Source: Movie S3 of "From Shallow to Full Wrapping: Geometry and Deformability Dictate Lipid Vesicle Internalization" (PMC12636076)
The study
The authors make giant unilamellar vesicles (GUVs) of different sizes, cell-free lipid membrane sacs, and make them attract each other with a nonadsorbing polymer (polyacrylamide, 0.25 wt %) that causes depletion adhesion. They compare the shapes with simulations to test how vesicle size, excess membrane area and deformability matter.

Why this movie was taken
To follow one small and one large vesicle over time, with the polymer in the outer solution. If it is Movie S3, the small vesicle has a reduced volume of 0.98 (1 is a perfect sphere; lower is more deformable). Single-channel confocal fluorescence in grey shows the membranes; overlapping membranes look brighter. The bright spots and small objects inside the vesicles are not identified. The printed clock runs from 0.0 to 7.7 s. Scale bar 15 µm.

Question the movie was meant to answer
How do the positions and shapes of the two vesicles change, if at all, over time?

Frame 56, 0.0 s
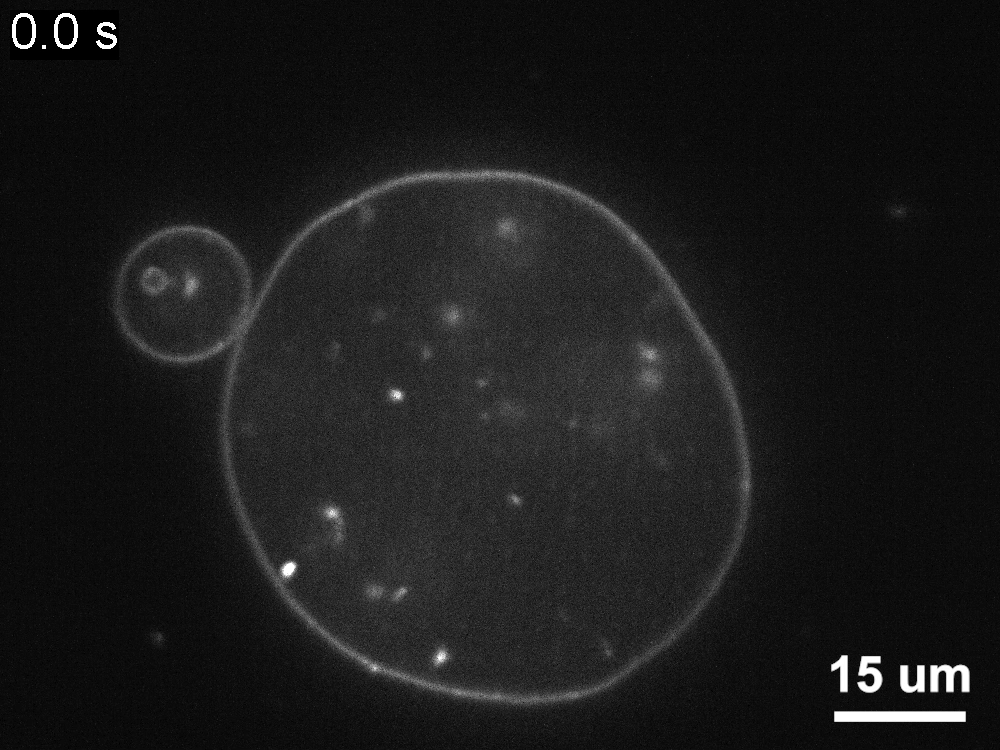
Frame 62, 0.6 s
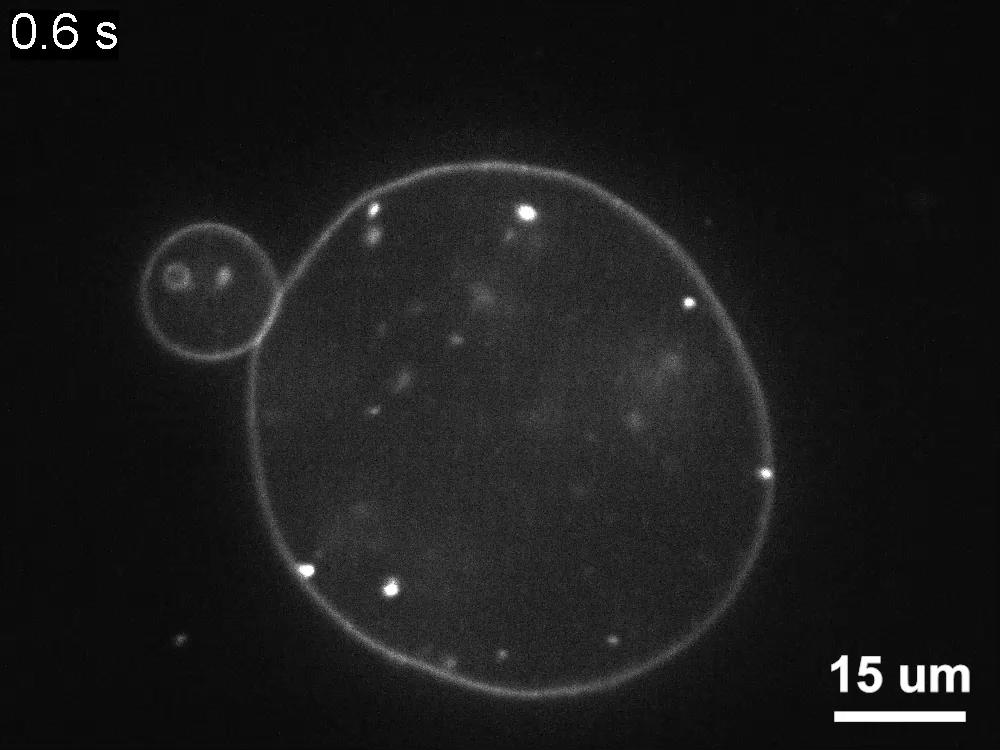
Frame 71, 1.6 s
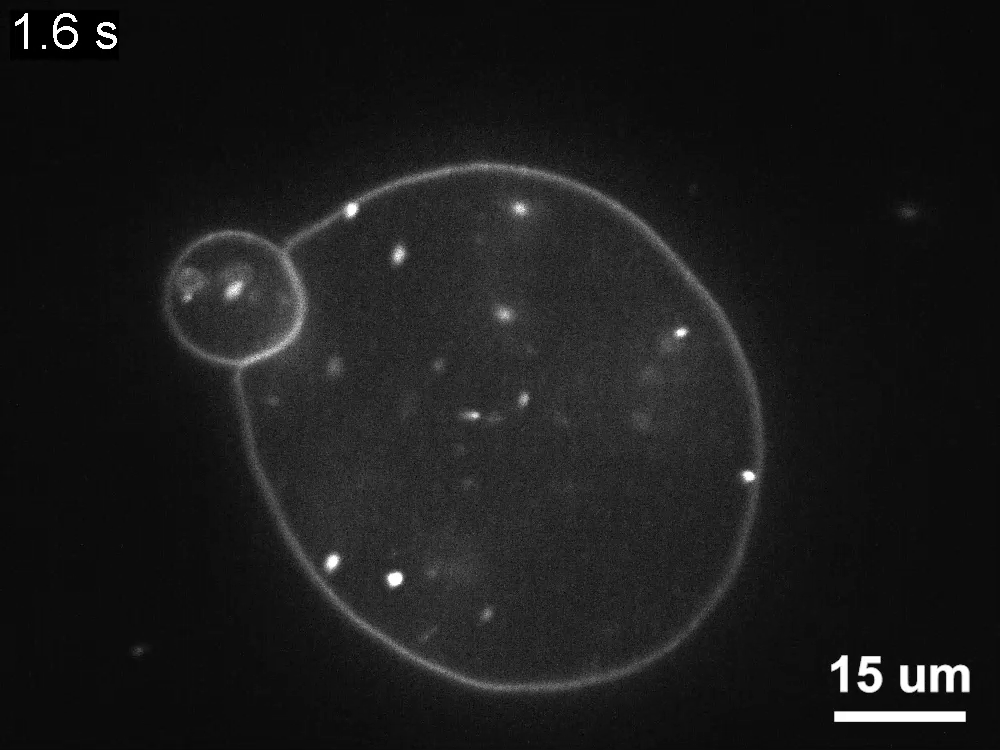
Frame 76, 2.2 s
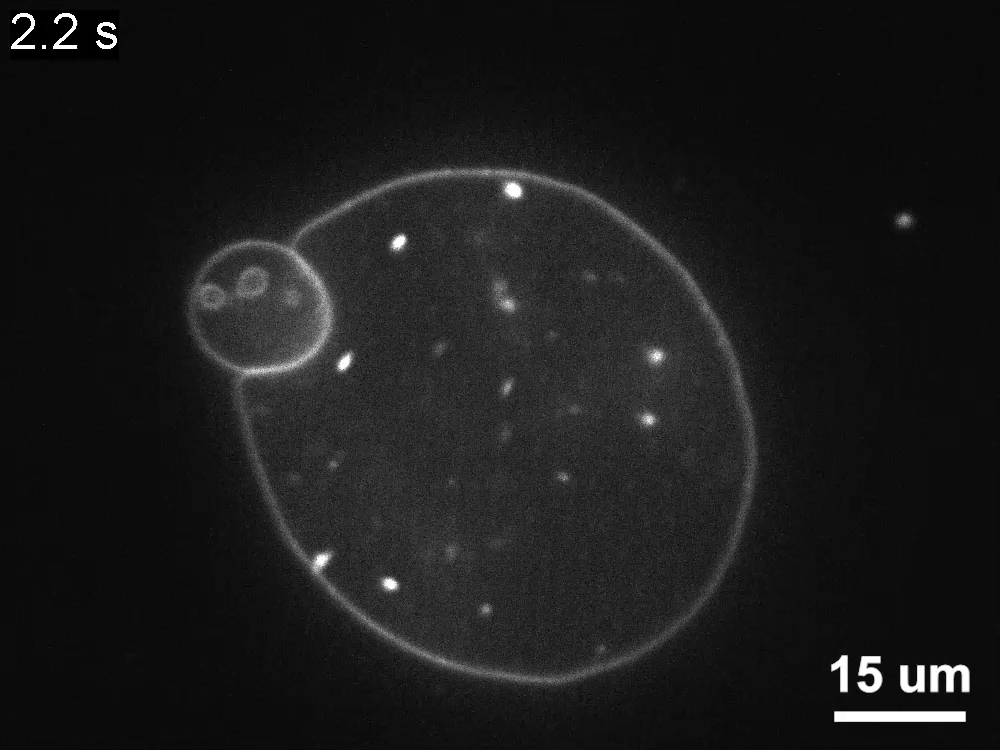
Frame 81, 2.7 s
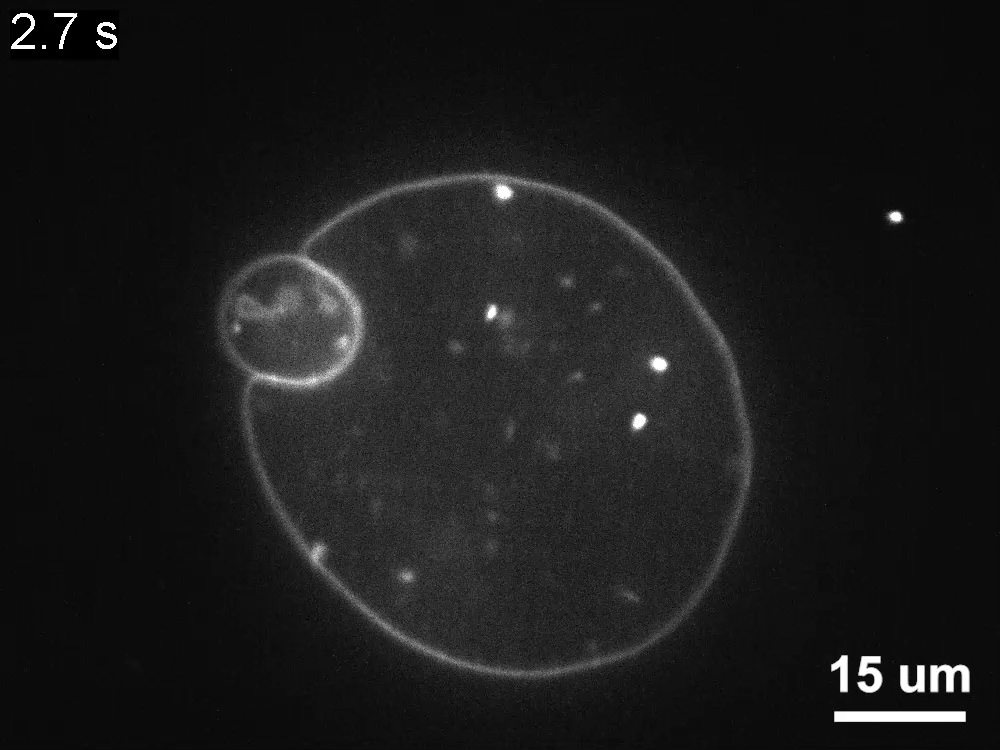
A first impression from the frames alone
Membrane area budget does not close with the spheroid in my summary; wrapped area seems to come from a hidden reservoir or a flat base. My summary proposed a start shape 60 µm wide and about 40 µm tall. That conserves volume but not area. Its area is about 8,900 µm². The end state needs about 8,800 µm² for a 53 µm sphere plus roughly 750-800 µm² for the wrap, and the outline still flickers, so some slack remains. The shortfall is about the size of the whole wrap, yet a bilayer stretches only a few percent. Inference: the starting vesicle held area that an ellipsoid does not capture. It could be a truncated sphere with a flat base on the coverslip: about 60 µm wide and 37 µm tall, it matches both volume and area by rough calculation. The area could also sit in folds, tubes or unresolved undulations. A flat base matters because depletion could also stick the vesicle to glass, so wrapping might compete with detachment. Estimates rest on one plane and visual measurements.

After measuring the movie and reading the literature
Membrane 'shortfall' is just a flattened vesicle
In the one vesicle pair where the sum could be done, the membrane that seemed missing when a large lipid sac swallowed a small one disappears from the accounts if the sac is a flattened pancake before and less flattened after, a shape the paper already attributes to gravity.

A large vesicle can swallow a small one only if it has spare membrane. The first reader compared a 60 x 40 µm spheroid at the start with a 53 µm sphere plus the wrap at the end, and found the membrane short by about the area of the wrap. Was some of it hidden?

What could not be tested comes first: no side view, z-stack or coverslip plane of this pair is available. Height and base shape are inferred.

What is seen is solid. In all 71 recorded frames I traced the large outline; its section falls from about 2,830 to 2,190 µm², equivalent radius 30.0 to 26.4 µm by the movie's bar. With the reader's two shapes the shortfall is reproducible: a spherical end plus a 730 µm² wrap would need a starting spheroid 33.2 µm in radius.

The weak assumption is the end state. One section cannot show a sphere. The authors' 3D values for this pair are nu_large 0.77, nu_small 0.98 and volume ratio 0.035, leaving the outer membrane at nu 0.92 after wrapping, about 6% more area than a sphere. Their supplement says large vesicles settle into pancakes because of the sugar density mismatch.

In this one pair, a heavy sac of fixed area and volume should shrink in section radius by 1.138; the settled frames give 1.136, though the brief minimum near frame 94 gives 1.16. Start area and end plus wrap agree to 0.2-1.6%, using the paper's volume, so this is not fully independent. The movie alone gives nu_large 0.74 (0.70-0.78), overlapping 0.77 but broad. Plain ellipsoids leave 2-3.5%, so the plane does not prove a flat base. A store as large as the wrap (9% of the area) is not needed.

Movie S2 also contracts, but its radius wanders after wrapping (ratio 1.08-1.16 against 1.13 predicted), so it supports the direction only and warns that single planes can err by several per cent.

The reader's flat base is half right: the gravity model gives a flat contact about 0.8 of the radius wide. Sticking to glass is possible, as depletion does hold vesicles to supported bilayers, but no frame shows it.

One by-product: the printed bar implies a small-vesicle radius near 7.5 µm, whereas Table S3 says 4.35 µm and Fig 3A agrees with the table. Movie S2 differs from its figure by about 1.9. Ratios survive; absolute areas may not.

The finding is ordinary and already contained in the paper's excess-area equation and gravity note.

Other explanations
1. Plain oblate ellipsoids, no flat base. FOR: with the paper's volume they close to 1.9-3.5%, near trace error (0.3 µm in radius is about 2% in area). AGAINST: with nu 0.77 the predicted final radius is 25.7 against 26.4; inverted from the movie they give nu 0.70 (0.63-0.74), below 0.77. Cannot be excluded from one plane (about 0.3 as the better shape); it also needs no reservoir.
2. Truncated sphere stuck to glass by depletion. FOR: geometry fits if the end is a sphere (R 29.5, height 37.6); polymer is outside the vesicles; the Methods passages read mention cover glass and no passivation; depletion adhesion of vesicles to a supported bilayer is known. AGAINST: requires nu about 0.866, not the tabulated 0.77; gravity alone gives a flat contact about 0.8 of the radius (model). Late smooth drift of the outline is only weak evidence, since stage drift is not excluded. About 0.08.
3. Folds, tubes or unresolved undulations storing most of the wrap's area. FOR: tubes store area in related vesicles; unresolved undulations cannot be seen here. AGAINST: residual 0.2-3.5% of the total, against a wrap of 9.1%; no tubes noticed at the outline, though this was not searched systematically. About 0.07.
4. Focus or tilt alone. FOR: the dip and rebound near frames 90-98 and S2's wandering radius may be focal. AGAINST: the membrane edge half-width stays at 3.5-5 px apart from one frame at 6.5 (frame 61), which is only a weak focus test; both movies measured contract during wrapping. About 0.03 for the main change.

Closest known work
Nearest: PMC12636076 (source, opened): same pair, same area accounting and gravity flattening. Left over: only the check of that accounting against the movie's section radii, and the scale-bar mismatch; neither is a new biological or physical result.
PMC11187966 (passages opened): condensate endocytosis by giant vesicles; compares area gained with area spent and finds surplus in nanotubes. Same budget logic; differs in cargo and in light-made area.
PMC12550850 (passages opened): deflated vesicles held to a supported bilayer by depletion, xz sections show spherical caps and flat discs. Same flat-base geometry; no engulfment, and adhesion rather than gravity.
Kraus, Seifert and Lipowsky 1995: cited in the SI, not opened.

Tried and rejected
Bending-only oblate shapes: optimiser failed or diverged, not used. Bright-arc wrapping fraction: fails its own control, reading about 0.5 before wrapping, so no budget through time was possible. Small-vesicle ellipse fits at frames 123 and 126 and shrunken circle fits at 82-96 discarded as poor. Tilted oblate with a spherical end: leaves about 4% deficit (hand calculation). Spherical end: conflicts with Table S3. S2 as a quantitative repeat: withdrawn, radius not settled.

